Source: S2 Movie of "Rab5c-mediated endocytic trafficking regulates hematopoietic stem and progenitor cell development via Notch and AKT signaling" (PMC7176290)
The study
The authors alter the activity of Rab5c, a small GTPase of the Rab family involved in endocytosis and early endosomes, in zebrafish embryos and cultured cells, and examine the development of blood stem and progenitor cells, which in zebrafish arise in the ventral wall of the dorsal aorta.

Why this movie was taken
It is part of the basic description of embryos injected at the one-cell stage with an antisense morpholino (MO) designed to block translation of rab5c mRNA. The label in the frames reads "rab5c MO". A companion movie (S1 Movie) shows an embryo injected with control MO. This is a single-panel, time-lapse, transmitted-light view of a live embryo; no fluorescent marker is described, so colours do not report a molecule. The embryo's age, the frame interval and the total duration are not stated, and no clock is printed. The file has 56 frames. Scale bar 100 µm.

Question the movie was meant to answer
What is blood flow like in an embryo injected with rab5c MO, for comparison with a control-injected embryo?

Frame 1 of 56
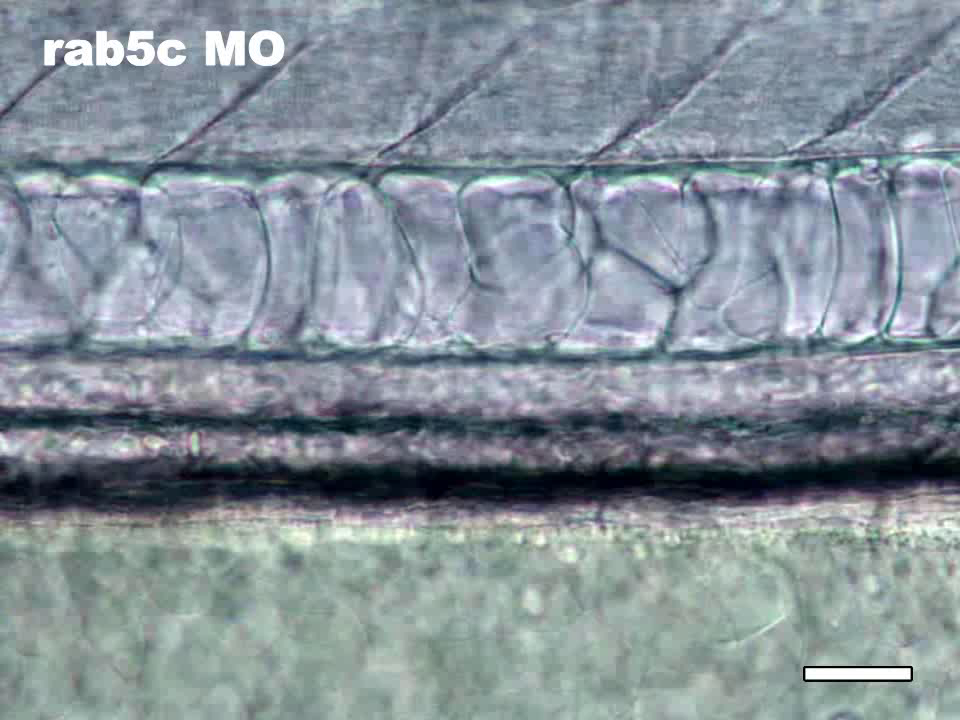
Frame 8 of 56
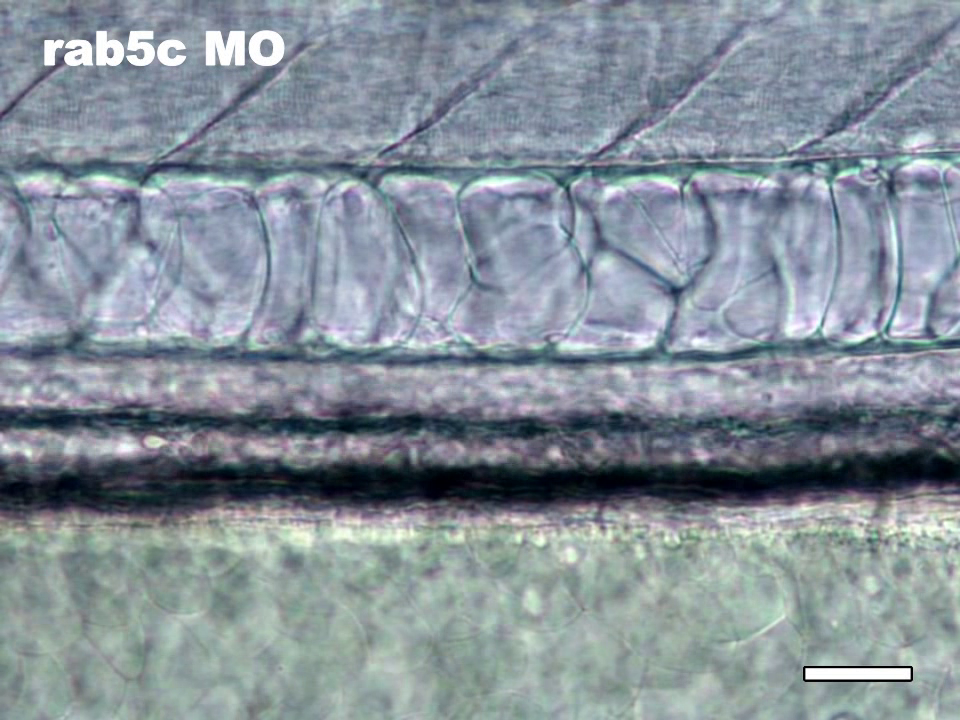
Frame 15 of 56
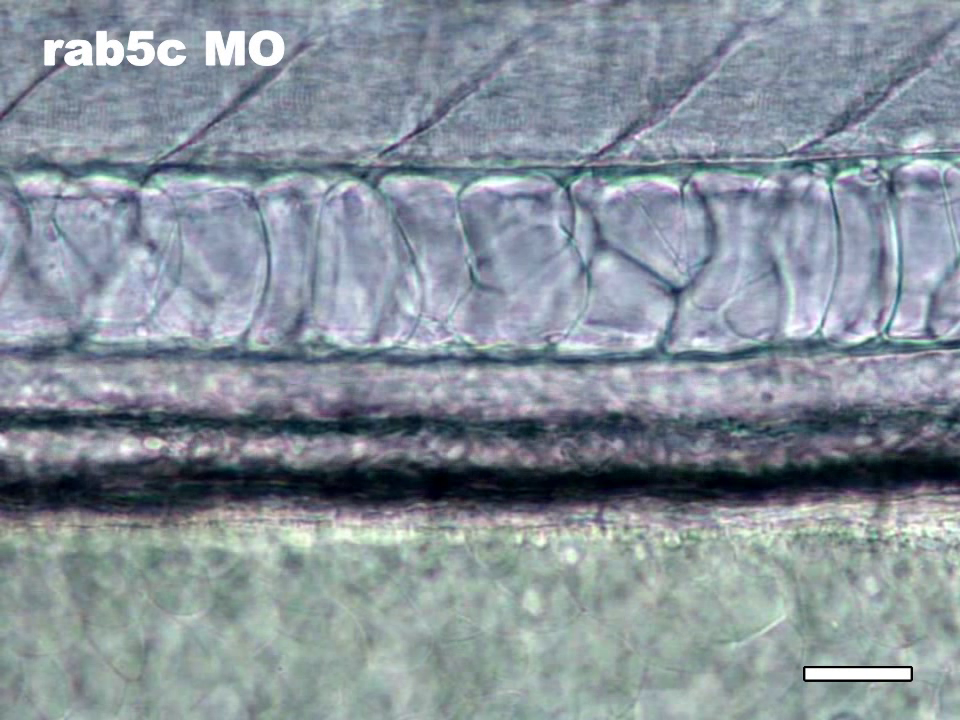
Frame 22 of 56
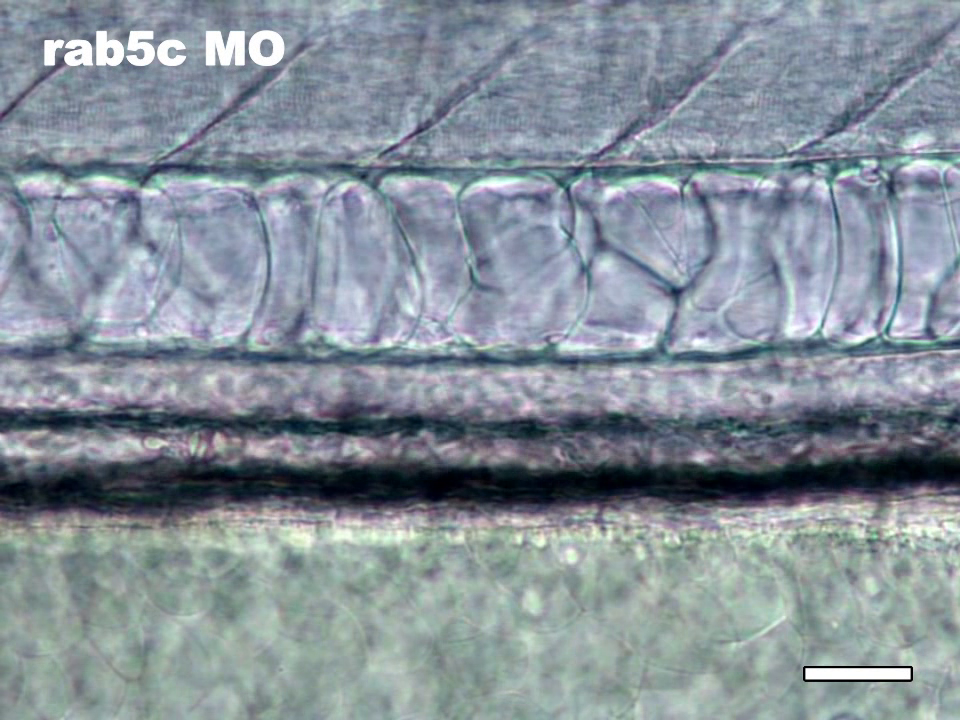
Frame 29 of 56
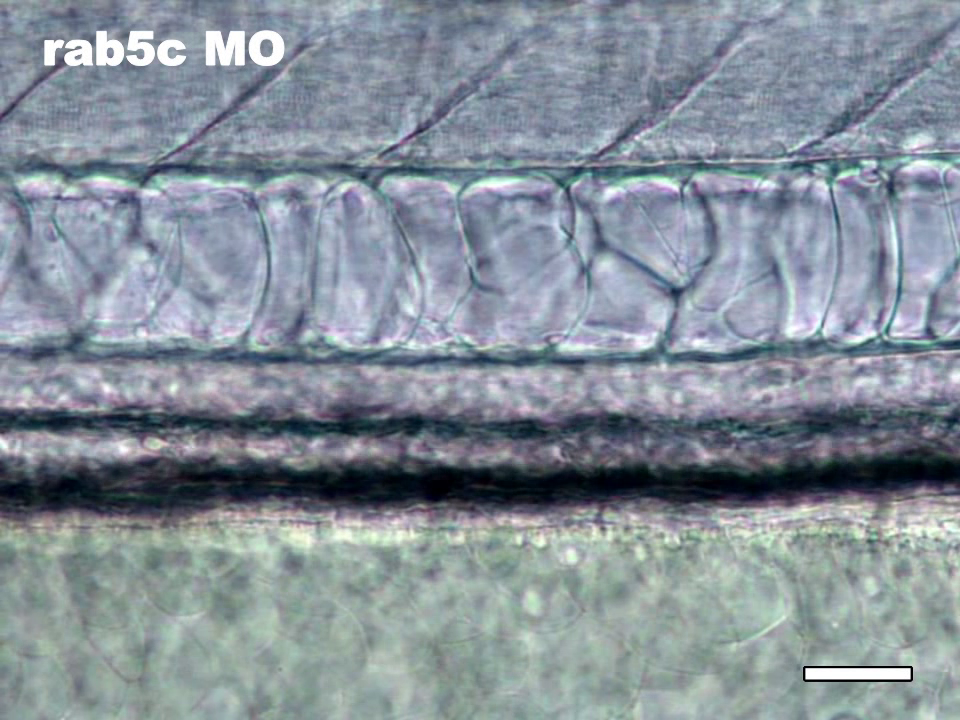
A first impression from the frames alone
The stationary venous body is a teardrop with its thin tail pointing upstream, as in a tethered cell or an intraluminal strand. Seen: in the close-ups the oval body tapers on its tailward side into a thin stalk or paired lines, clearest at frames 8-15, 21-24 and 45-46. It keeps this place and polarity to the end. Venous blood moves headward by faint matches, so the bulk lies downstream and the stalk upstream. The notes treat the body as a plain oval. Established knowledge: a cell held by a membrane tether hangs downstream of its anchor. Inference: this could be an adherent leukocyte or other blood cell on a tether, an endothelial process, or a strand or pillar crossing the lumen. Persistent adhesion would be interesting in an embryo with altered endocytic trafficking, because endocytosis controls how long adhesion receptors stay at the surface, but one embryo cannot link it to the knockdown.

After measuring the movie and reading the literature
Anchored teardrop body in a fish embryo vein
In one fish embryo, a small teardrop-shaped body stays fixed over the main trunk vein with its thin tail pointing tailward, and in some heartbeat-like intervals red cells flatten and linger just beyond the tail; whether it lies inside the vein, what it is, and whether the gene knockdown matters are untested.

What would settle this finding, optical sections through the vein and cell labels, is not in these files. So the shape can be confirmed, but not the place or the identity.

The first reader was right about the shape. Over the vein of this one rab5c morphant, a bright body stays put in 56 of 56 frames. It is 17-19 pixels tall in the bulb and narrows to 7 pixels tailward. Passing cells do not draw this tail: its pattern repeats in 10 of 10 bursts at 0.89-0.97, against 0.20-0.68 in featureless vein. Past the neck it continues as a fine static line and meshwork. The more variable "paired lines" beyond are red cells on edge.

Those red cells are the main hint that the structure projects into the blood. At frames 1-6, 20-24, 31-34 and 51-56 they appear beside the tail as upright discs, wedges or V shapes. Pooled frame-to-frame persistence there is the highest of 77 vein windows, and frames 20-24 hold the strongest sustained run in the vein.

Other measurements weaken this. Burst by burst, the site ranks in the top ten of 77 in only 4 of 10 bursts and falls to 65th in one. At longer lags it is unexceptional. The headward creep, present in 8 of 10 bursts, also occurs at x 700 and 860-880. Other static texture in the vein is as stable as the body. I therefore put an intraluminal or projecting structure at about 0.55 and a wall or outside structure at about 0.40. Within the first, a tethered cell and an endothelial strand are about equally likely.

Calling the tail side upstream is an inference from aortic motion (rightward in 11 of 11 windows) and anatomy. In both movies the moving texture carries over between frames and changes abruptly every few frames, for reasons I could not establish, so bulk venous flow cannot be read. The scale bar may be about twofold too large, by eye.

The one control movie shows no such body; one against one says nothing about Rab5c. The paper reports only unaltered blood flow; Fig 2, S2 Fig and the blot page show no such structure. Pillars and endothelial bridges are described in the zebrafish caudal vein plexus (PMC10706262). At most, this is one unlabelled possible example over the trunk vein.

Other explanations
1. Structure in or outside the side wall (endothelial nucleus and process, perivascular cell or macrophage, nearby pronephric cell) seen in projection, with wedge-shaped red cells due to local lumen narrowing or chance. For: static wall-like texture at x 560-600 and 710-740; slowing in only 4 of 10 bursts and creep elsewhere; green-only cmyb+ cells along the ventral vein in S3/S4. Against: deformed, in-focus red cells lie directly at the tail and temporal sd peaks there. About 0.40.
2. Passing cells or temporal carry-over drawing the tail. Against: tail repeats in 10 of 10 bursts, while carry-over fades within about 3 frames. It does explain the variable paired lines beyond the tail, which are red cells on edge. About 0.03.
3. Compression artefact or lens dirt. Against: the body follows the embryo through a 2.9 px drift. About 0.02.
Cause is a separate question: an effect of Rab5c loss is untested (1 body, 1 morphant, 1 control); prior about 0.05.

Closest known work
Nearest opened: PMC10706262 (passages read): transluminal pillars and endothelial bridges in the zebrafish caudal vein plexus, mean diameter 1.7 um and height 11 um; an intraluminal fold forms in the dorsal aorta; thin bridges rupture. Same: a fixed thin structure crossing an embryonic vessel. Differs: caudal plexus, endothelial label, 3D, no bulb with a tail. Left as new: at most one unlabelled possible example over the trunk vein.
PMC5054008 (passages read): red cells deforming among pillars in the caudal plexus at 32 hpf. Same: red cells meeting fixed obstacles. Differs: plexus, modelling.
PMC4992281 (abstract only): rolling mouse neutrophils with rear tethers 2-30 um long in a flow chamber. Same: body downstream of its tether.
PMC3656870 (abstract only): membrane tethers in monocyte arrest in vitro.
PMC6537425 (abstract only): Rab5c regulates CD93/Multimerin-2/beta1-integrin trafficking in cultured endothelium; no intraluminal body.
PMC9524573 (opened, no match for vein or lumen terms): macrophages contacting nascent blood stem cells in zebrafish; not a test.

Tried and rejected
Bulk venous direction from frame-to-frame shifts: medians near zero and mixed in sign. Headward creep as a unique mark of the contact site: rejected, similar at x 700 and 860-880. Continuous jamming of red cells: rejected, top-10 persistence in only 4 of 10 bursts. Persistence at lags 3-4: unexceptional. Static-texture score as a marker of such bodies: not specific; control vein reaches 0.91. Peak tracking of contacting cells: too noisy after frame 5. Automatic myoseptum spacing: noisy, so the scale-bar remark is by eye.

